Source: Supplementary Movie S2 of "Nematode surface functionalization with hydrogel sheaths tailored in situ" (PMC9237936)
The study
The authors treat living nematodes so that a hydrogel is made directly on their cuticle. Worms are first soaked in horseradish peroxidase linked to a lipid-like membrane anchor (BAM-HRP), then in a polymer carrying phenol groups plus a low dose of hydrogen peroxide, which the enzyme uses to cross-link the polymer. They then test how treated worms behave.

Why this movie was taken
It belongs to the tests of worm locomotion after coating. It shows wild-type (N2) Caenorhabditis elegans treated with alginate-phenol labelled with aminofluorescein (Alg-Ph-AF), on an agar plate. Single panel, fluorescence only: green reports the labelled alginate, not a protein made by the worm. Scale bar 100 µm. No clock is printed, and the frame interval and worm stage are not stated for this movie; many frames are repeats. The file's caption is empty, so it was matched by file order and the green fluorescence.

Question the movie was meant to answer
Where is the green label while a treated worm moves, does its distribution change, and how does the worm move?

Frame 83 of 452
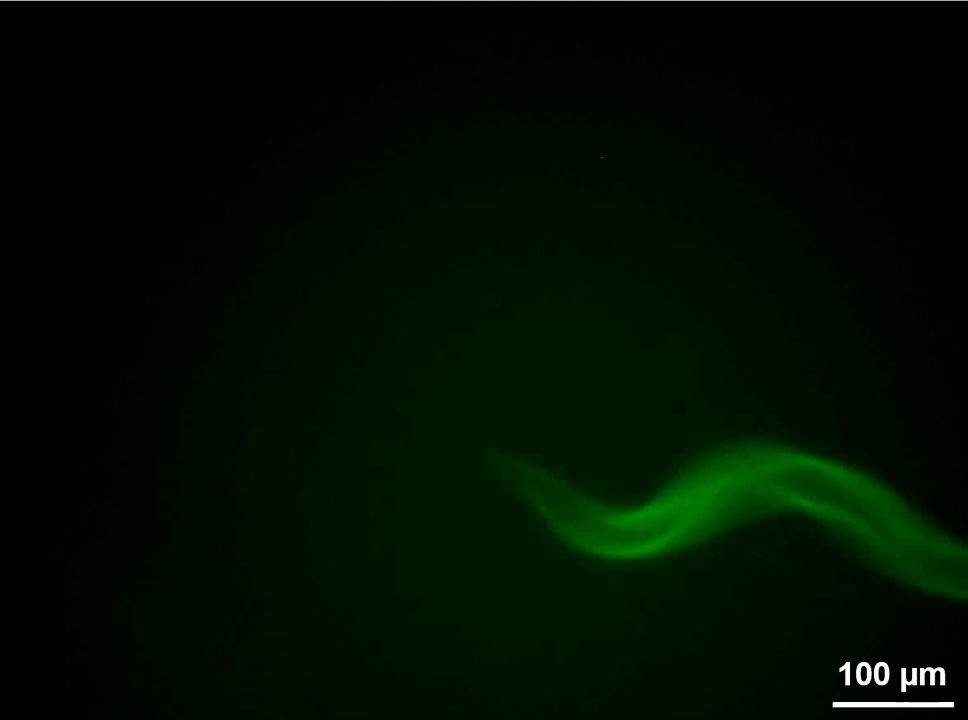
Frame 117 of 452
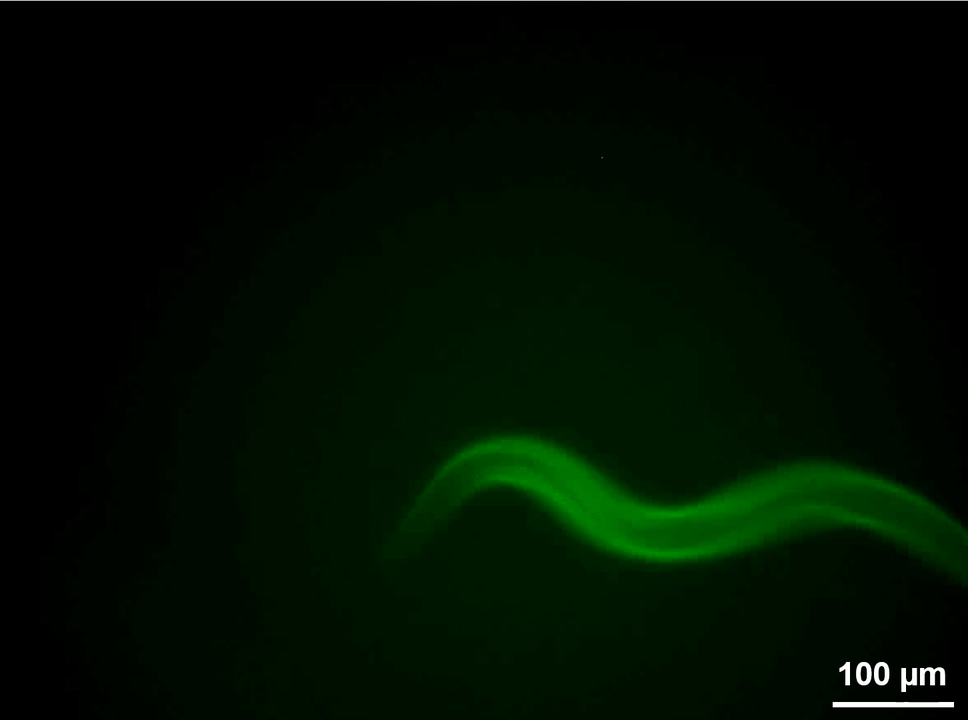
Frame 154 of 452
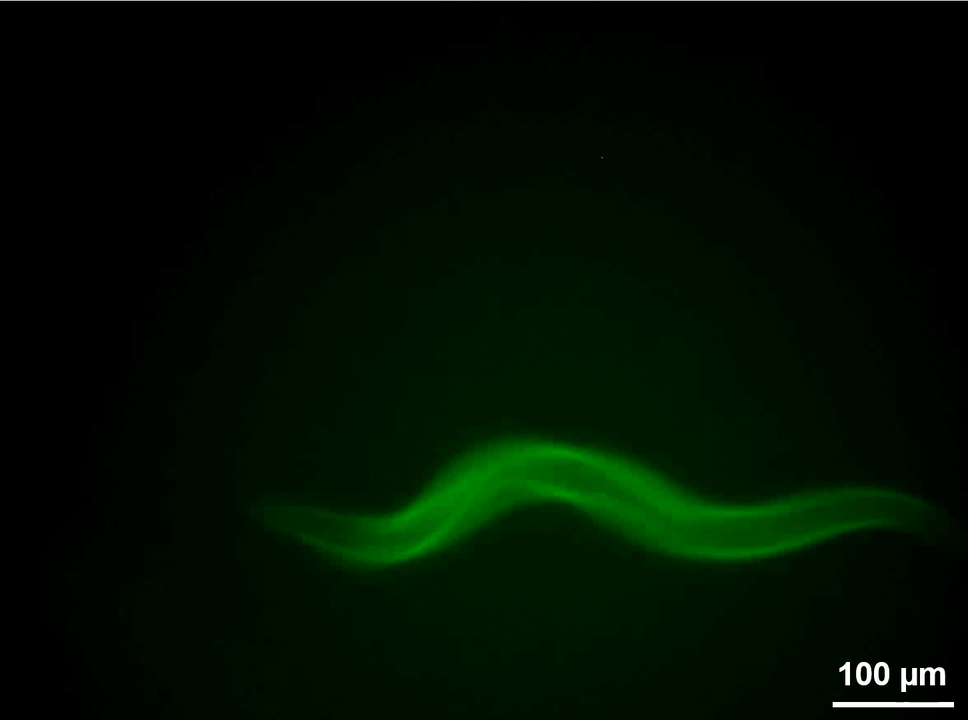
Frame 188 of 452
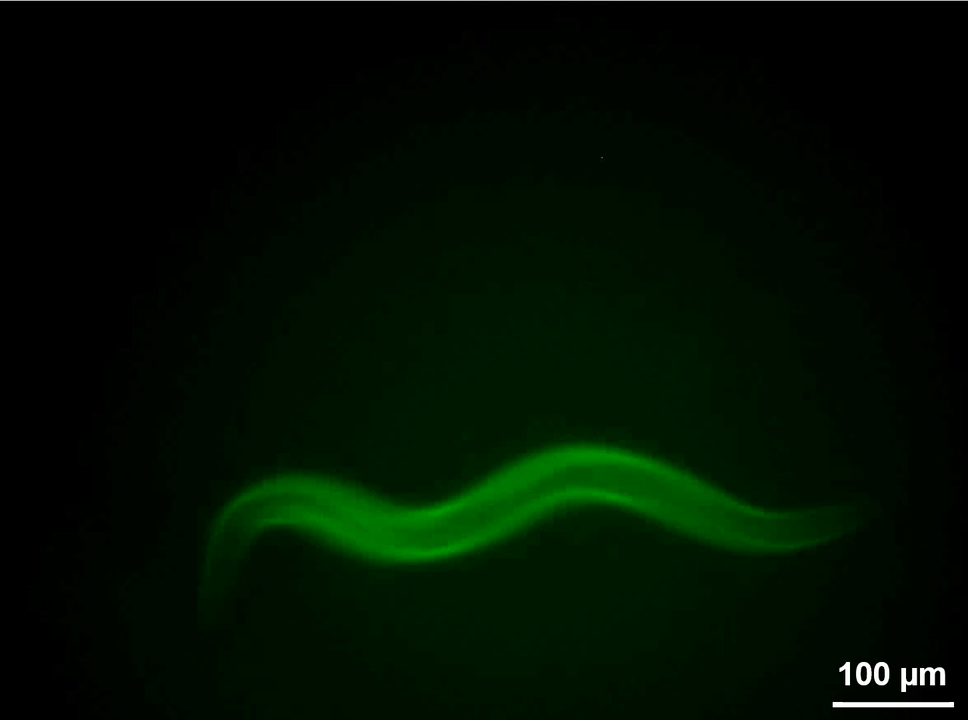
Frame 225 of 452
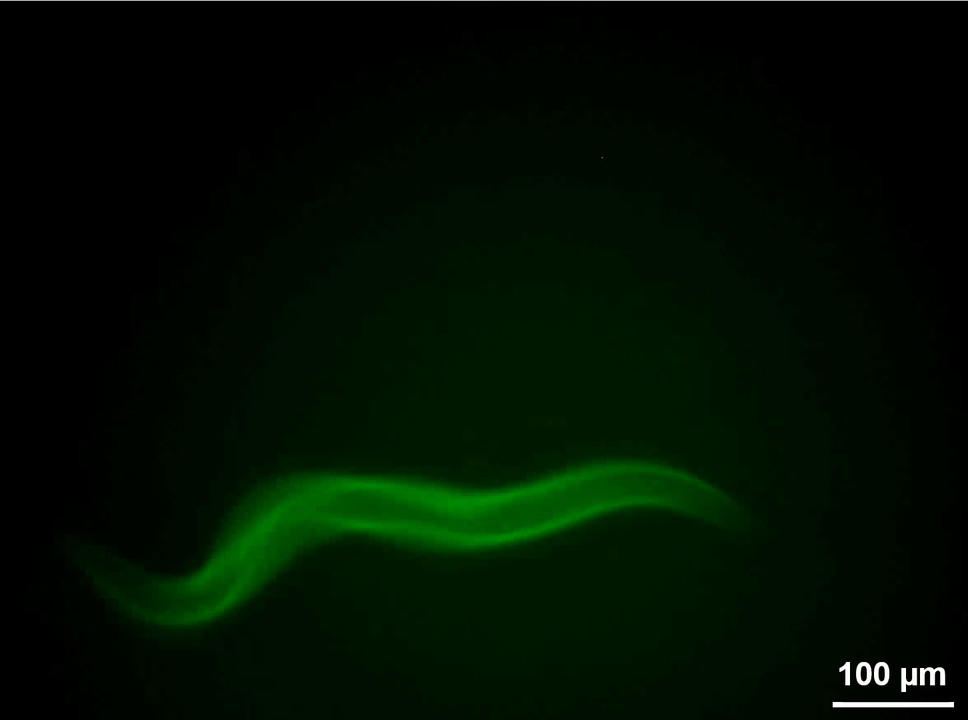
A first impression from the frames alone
Slope-only blur is an independent sign of sideways slip, apparently uneven along the body. Seen: the outline swells and the lines close inward mainly on slopes, while bend apexes stay sharp (83, 154, 225, 262). Follows from mechanics: a worm sliding exactly along its own track has almost no sideways motion, so long exposures should not widen its slopes. If bends drift rearward on the agar during the exposure, slopes blur and apexes do not, which is the pattern here. One exposure thus supports the slip inferred between exposures, without matching bends across half-cycles. Positions also fit: at one place toward the exit side, a trough in 225 and 262 is replaced by a crest by 297-334, so body sweeps sideways over that agar. Exception: the rear slopes in 297 and 369 and a midbody slope in 188 stay sharp although bends drifted around then. Inference: slip may be intermittent or confined to stretches, with some segments gripping. The notes treated blur and slip as separate matters.

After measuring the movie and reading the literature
Blurred slopes record sideways sweep of a worm
In this fluorescence movie of one coated worm, 13 of 17 measured slopes between bends are smeared because each picture is a long exposure of a body sweeping sideways; slipping on the agar is the likelier cause, but a moving plate could not be excluded.

What cannot be tested comes first. No mark on the agar is visible, so plate motion cannot be measured, and there is no immobilised, short-exposure or uncoated fluorescence control. Everything below is one worm.

A worm following its own track on agar hardly moves sideways, so a long exposure should leave its flanks sharp. Here 13 of 17 measurable slopes, in eight exposures, have a blur width above 20 px, against a median of 15 px at bend tips. The estimator reads zero on a sharp synthetic worm and recovers a known drift. Four rear slopes are as sharp as bend tips, as the first reader noted.

The blur does record sideways sweep. All 19 bend steps that could be followed move backward in the picture, by 57 px on average, while head and tail advance about 104 px. Bends also flatten as they pass back. Sweep computed from both predicts the blur (r = 0.77; 0.74 after removing slope angle), whereas slope angle alone (0.33) and drift alone (0.46) do not reach significance. The reader's sine law is therefore too simple.

Several checks weaken the step from sweep to slip. A single rigid shift per exposure, as a moving plate would give, predicts the blur nearly as well (0.70). Prediction from the preceding interval alone fails (0.28), while the following one works (0.94), and landmark error lowers the main correlation to about 0.65. Against plate motion, bends in one interval drift by different amounts. I put slip at 0.6 and plate motion at 0.3.

Uneven slip is suggested: corrected blur matches prediction on 11 of 11 front and middle slopes but is about half or less on 4 of 6 rear ones. Two of six disagree and the rank test gives p = 0.15. Grip as the cause is untested.

In the companion movie one non-coated and one coated worm slip about 7% and 10%, so coating alone is not enough to produce the apparent 36% here. Worm size and plate wetness may differ and were not tested.

The paper measures average speed and uses this movie to show that the sheath stays on; Fig. 3f contains the blur without mention. Small local slip is known in crawling worms, and poor traction in surface mutants. What is left is a blur-based reading in one coated worm, and a caution that outline width and label position on these slopes are motion-blurred. Short exposures of coated and uncoated siblings beside beads would settle it.

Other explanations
1. Plate or stage moving toward the entry side (about 0.3): a rigid shift mimics drift and blur, and predicts blur nearly as well (r=0.70 against 0.77). Background registration is uninformative: it sees only illumination, compression and one fixed bright pixel. Against: bends drift differently within one interval (23, 39, 62 px in 117-154; 45, 69, 88 px in 225-262), though landmark error is not known; 4 of 6 rear slopes are sharper than predicted; a small worm with a true slip near mmc1's 10% would need a steady shift of tens of px per exposure (inference).
2. Locally gripping rear segments, with slip elsewhere (about 0.25, a refinement rather than a replacement): 4 of 6 rear slopes fit, 2 of 6 do not; p=0.15.
3. Defocus, lift or roll on slopes (under 0.1): does not predict the dependence on sweep at fixed slope angle (partial r 0.74). No focus series to test it.
4. Uneven or loose gel (under 0.05): a still coated worm in Fig. 2b has sharp paired edges; one example, different worm.
5. Frame blending or compression (under 0.05): exposures are held about 35 frames; only two small steps inside repeats.

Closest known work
Nearest: PMC3391229 (opened): worms on 4% agar crawl nearly without slip, with small local slip seen as trail imperfections. Same: local slip during crawling. Differs: no coating, not read from exposure blur.
PMC2430527 (opened): plate crawling is almost slip-free; contrasts with the apparent 36% here.
PMC10151413 (opened): surface-coat mutants move 'skiddily' on agar, attributed to poor traction; genetic, qualitative.
PMC13518797 (opened): friction uneven along the body; no coating, no blur readout.
PMC4277086 and PMC13677949 (abstracts only): gaits across media; motion blur in fluorescence microscopy.
Left as new: a blur-based reading of sideways sweep in one gel-coated worm. No paper found on slip of gel-coated nematodes in a limited search.

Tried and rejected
Slope angle alone (r=0.33, ns) and drift alone (r=0.46, p=0.06) rejected as sufficient predictors. Rigid shift tested and NOT rejected by blur (r=0.70). Preceding-interval prediction failed (r=0.28, n=11); following-interval succeeded (0.94, n=11); the two sets of slopes differ, so no timing is claimed. Correlation within the 6 rear slopes alone is not significant (r=0.52, p=0.29); within 11 front and mid slopes r=0.86. My earlier view that unevenness is explained by flattening was withdrawn after the baseline-corrected check. D itself falls toward the tail (Spearman -0.53, p=0.03). Simulated exposures of mmc1: extra edge width 2.8-3.3 px non-coated, 2.2-3.1 px coated, flat to steep; normal displacement there is 4-6% of body displacement with little slope dependence, partly noise. Checks returned nothing and were rewritten (15, 22). The 17 slopes share bends and one worm, so p values are optimistic.

